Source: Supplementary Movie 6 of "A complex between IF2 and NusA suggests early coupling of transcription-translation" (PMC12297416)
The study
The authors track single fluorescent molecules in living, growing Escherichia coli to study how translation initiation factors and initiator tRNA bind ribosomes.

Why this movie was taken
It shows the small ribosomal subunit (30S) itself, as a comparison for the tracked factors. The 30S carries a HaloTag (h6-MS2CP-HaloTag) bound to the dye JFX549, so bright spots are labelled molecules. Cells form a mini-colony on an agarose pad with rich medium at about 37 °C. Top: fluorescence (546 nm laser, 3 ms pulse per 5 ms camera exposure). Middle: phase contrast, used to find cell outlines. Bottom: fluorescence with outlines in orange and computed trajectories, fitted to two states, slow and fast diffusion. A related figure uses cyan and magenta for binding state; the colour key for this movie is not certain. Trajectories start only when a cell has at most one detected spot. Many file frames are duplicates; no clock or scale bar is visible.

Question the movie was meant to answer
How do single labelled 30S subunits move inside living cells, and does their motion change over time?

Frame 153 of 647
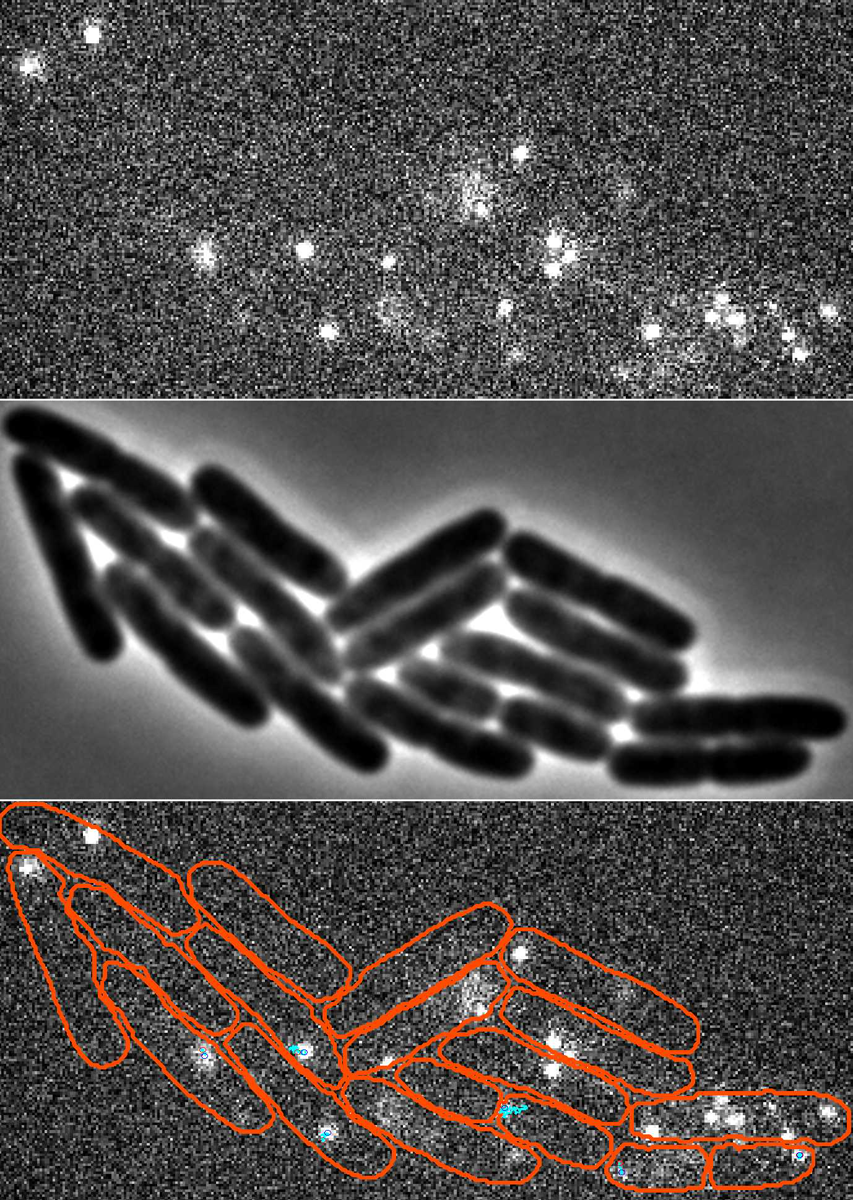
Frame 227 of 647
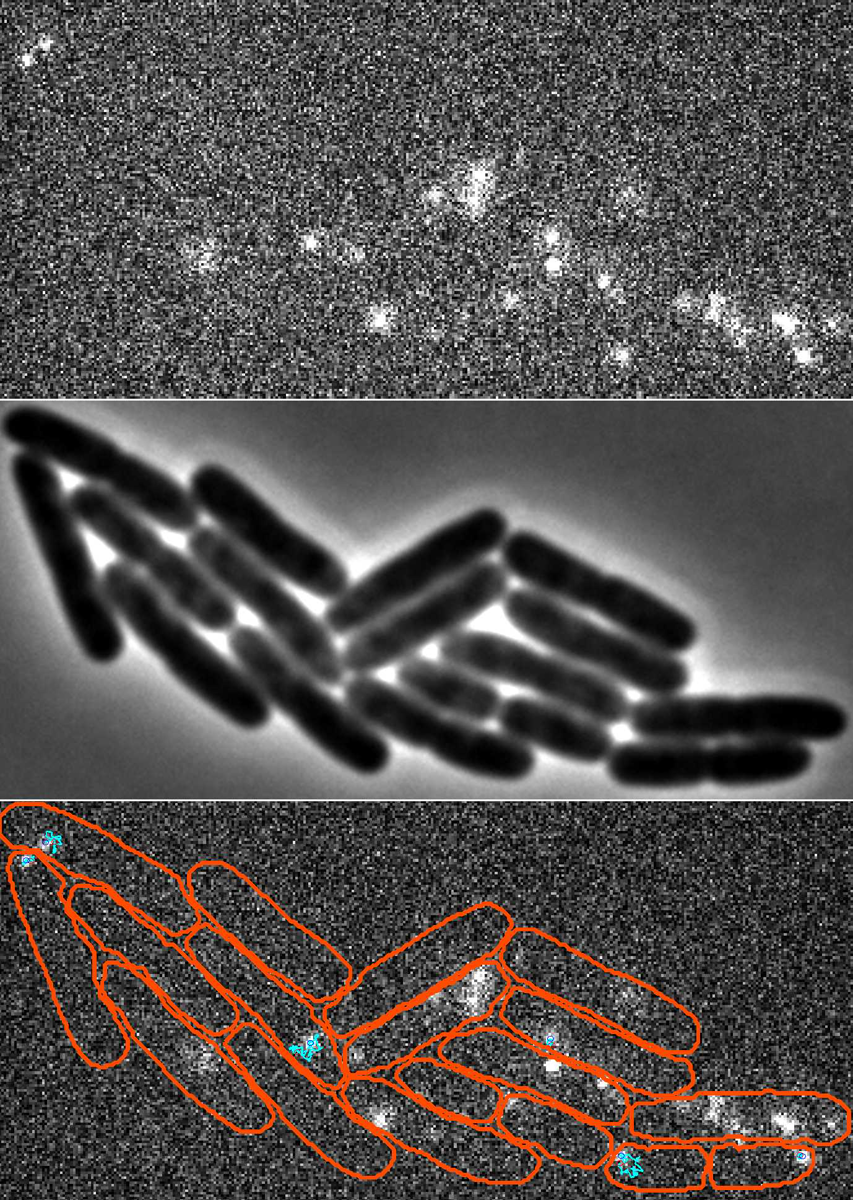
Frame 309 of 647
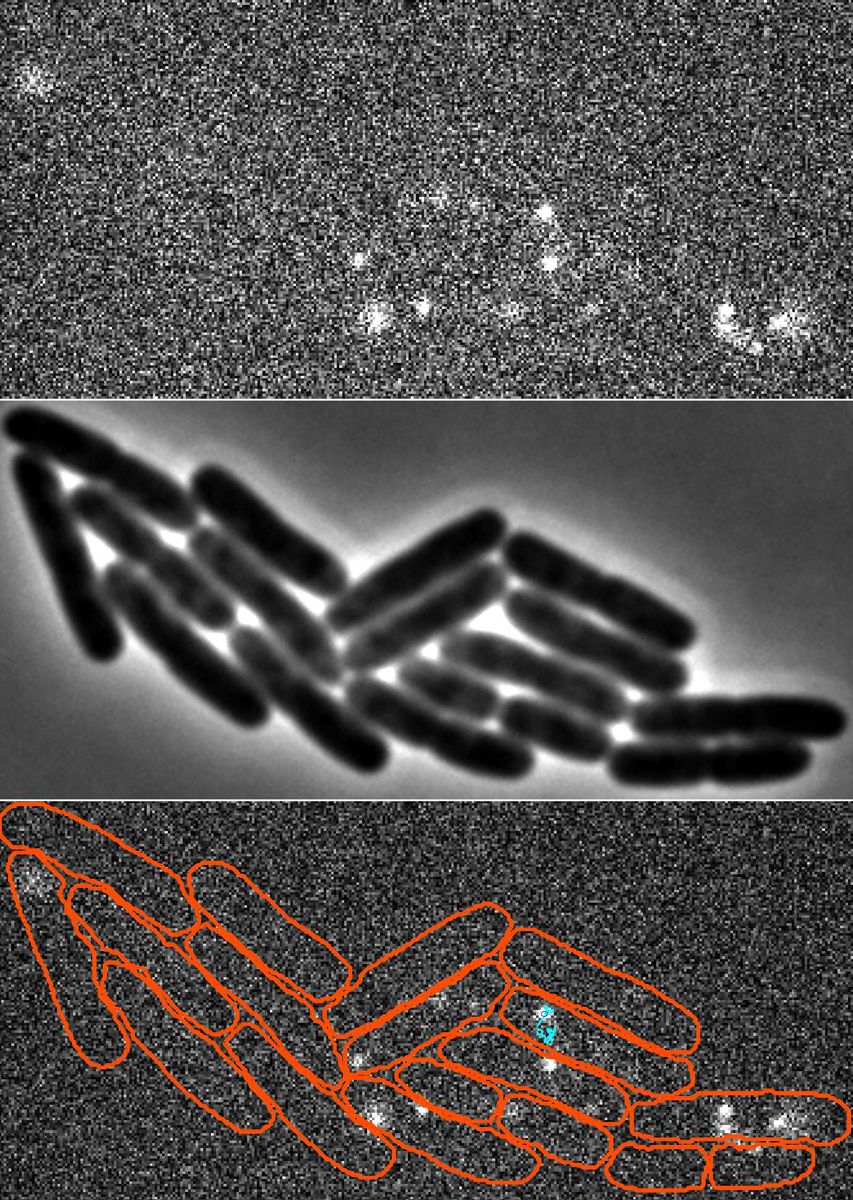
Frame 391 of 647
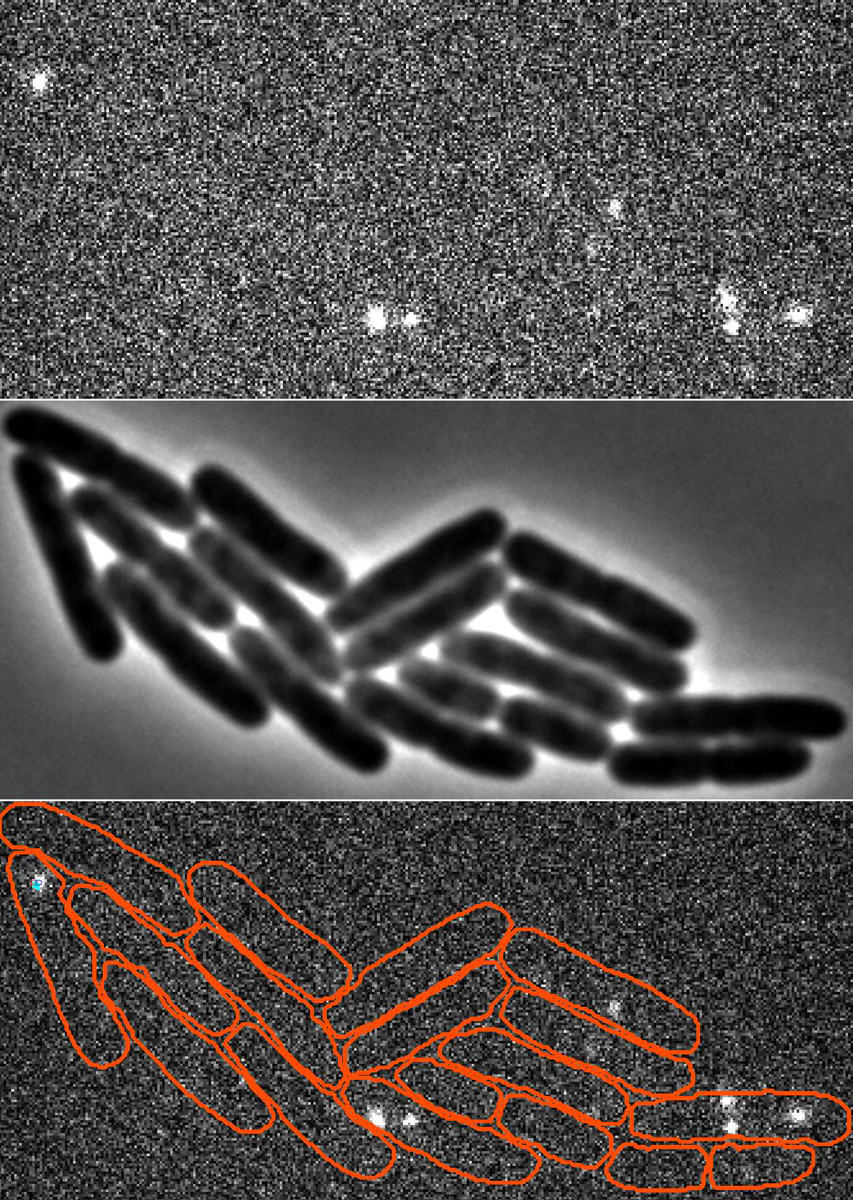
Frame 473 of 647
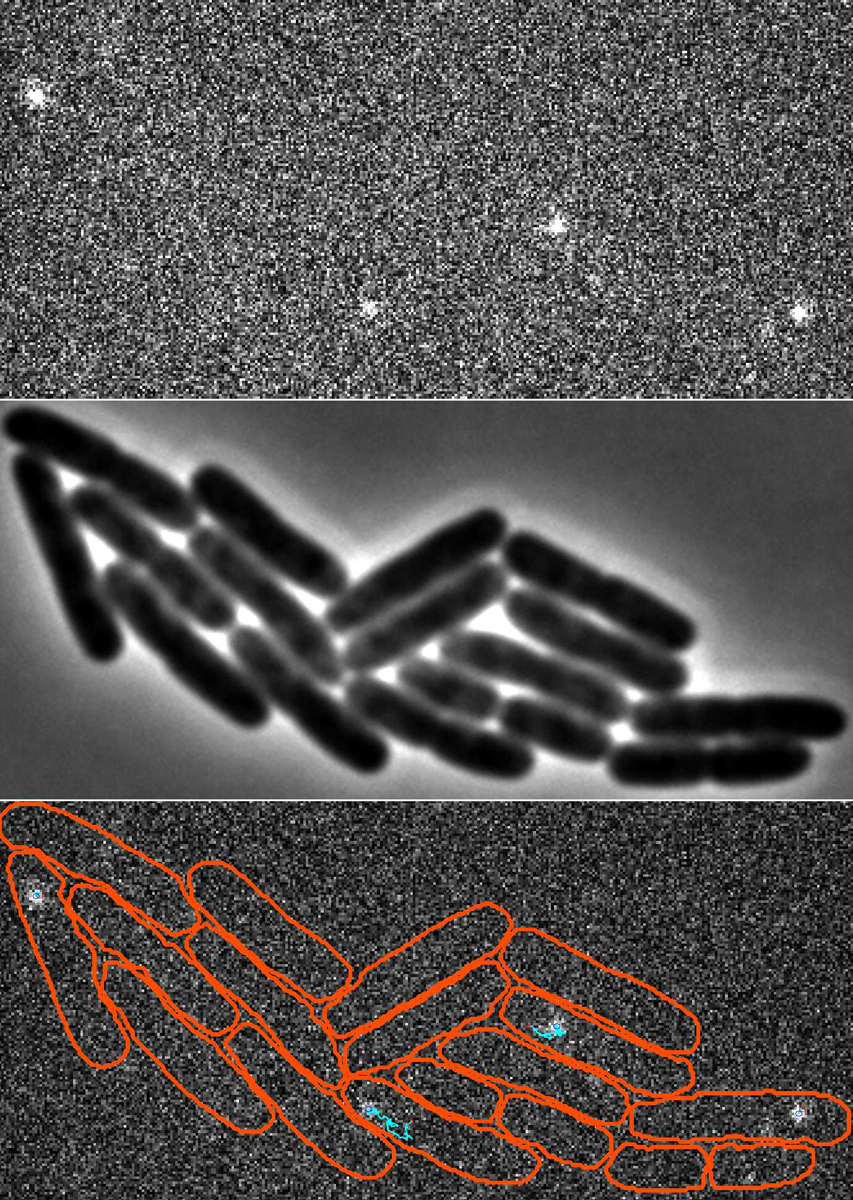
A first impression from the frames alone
One 30S switches from local jiggling to large steps while a 30S about half a cell width away stays fixed. Seen: in the sampled frames the upper 30S sits almost still at 240-277. It is then displaced differently at 296, 309, 314 and 333, crossing much of the cell width. The companion is within about 0.05 µm of one place from 240 to 309 (my reading, assuming a cell is about 1.1 µm wide). The still companion acts as an internal control against stage drift for the frames they share; it is gone by 314, so the later steps lack that control. Inference: this is a candidate release from mRNA or a polysome losing its tether. A switch to another label is also possible, because several 30S were clustered here earlier. Known dwell times of tens of seconds make a release in under two seconds uncommon in any one 30S, so the event is worth checking, not accepting.

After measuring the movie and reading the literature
Ribosome spot speeds up as second spot overlaps
In 1 of 9 tracks from one movie of living bacteria, a glowing small ribosome subunit goes from jiggling to roaming, but for three images at the change extra light appears, probably a second labelled subunit, so it is not certain that the same one moved off or why.

Small ribosomal subunits (30S) are mostly on mRNA and slow; free ones are faster. The first reader picked one spot that seemed to pass from slow to fast while a neighbour stayed put.

What could not be tested comes first: no unclipped raw data, 50S or mRNA label, or second 30S movie was available, so molecular identity and cause remain open.

The change in motion is real in 1 of 9 trajectories (511 frames). Corrected D rises from about 0.02 to about 0.7 µm2/s, assuming 46 nm camera pixels. The change point at 285 far exceeds a one-diffusion null, also after removing 285-289. The companion, in the adjacent cell, stays within about 0.035 µm s.d. to 309, so drift is excluded to that point.

The reader's own refuting sign, a brightness step near 285, appears as a pulse. At 285-289 raw light rises 1.4-1.6-fold, fitted light about doubles and the spot broadens. The three-frame rise is +41%, against at most +29% in the other eight trajectories. Two overlapping labels are the likely reason. Evidence against two full labels: clipping lies between the one- and two-emitter simulations, large-box light overlaps single-spot frames, and the two-emitter test alarmed in one of five controls.

Which label went on is unresolved. The authors' marker drops to a lower emitter and jumps back, which favours a swap. An upper emitter can however be followed smoothly, with steps like the later fast part, and none remains at the old slow position, which favours the same particle. My first idea, an old label blinking back in place, failed a recheck. I give 45% to the same particle speeding up, 40% to a swap.

The overlay stays cyan, the slow class; magenta is readily found in Movies 3 and 4. The 1 µm2/s threshold lies above nearly all 30S states, so the overlay neither supports nor excludes release.

This kind of switching is known. PMC8986856 used the same label, set the bound/free threshold at 0.25 µm2/s and found about 24 s bound and 1.3 s free; about 0.1 releases would be expected in our 2.6 s. The source paper's reviewer response says transitions occur within its movies. What remains is one uncertain example, and a caution: starting tracks with at most one detected spot does not guard against a label appearing later.

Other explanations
1. Identity swap: the slow label vanished at about 283-291 and the tracker linked on to another 30S. About 40%. For: extra light for three frames at the change, broader spot, better two-emitter fit, a tracker jump; it explains pulse and change together. Against: no emitter remains at the old slow position at 287-289, so the slow label must already have gone dark while others appeared. I first thought the extra label was an earlier one returning to its place, but at 223-225 the surviving single spot itself sits there, (548,240) and (547,242), so that argument is weak.

2. One molecule only, extra light from focus or blur: about 8%. Against: blur of one simulated emitter gives no doubling on average (above 100k in 0-5% of frames) and fewer clipped pixels. For: clipping counts fall between one and two emitters, and controls often exceed 1.6x median in fitted light (up to 16% of frames).

3. The 30S stays bound and its mRNA or polysome moves: about 6%. It cannot be separated from release without a 50S or mRNA label.

4. Drift, repeated frames or one diffusion constant: under 1%.

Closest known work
PMC8986856 (opened): the same h6-MS2CP-HaloTag 30S label in E. coli. It reports long-lived diffusion states, a bound/free threshold of 0.25 µm2/s, about 24 s bound and 1.3 s free, over 90% bound. Same: slow-to-fast switching read as mRNA binding and release. Different: population rates, longer exposures. Left as new: only one uncertain example at 5 ms, no new kind of behaviour.

PMC12297416 (source, opened): same range of 30S states; response letter claims transitions within movies.

Seen only as search hits, not opened: PMC9670183 (B. subtilis ribosome dynamics), PMC9997658 (ExTrack).

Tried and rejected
Stage drift (companion still to 309). Repeated frames. One constant D. One blurred emitter (not excluded frame by frame). A second switch in the same cell at 405-647: my tracker had joined two trajectories across a dark gap; split, neither changes. The idea that an earlier label blinked back at its old place: not supported, since the surviving spot sits there at 223-225. Fitted brightness alone as proof of two emitters: rejected, controls fluctuate too. The two-emitter test alarmed in 1 of 5 controls (bottomR, 5 frames at 201-211, gain up to 149), so it is not decisive. Two seeds failed to track. One script failed and was rerun.

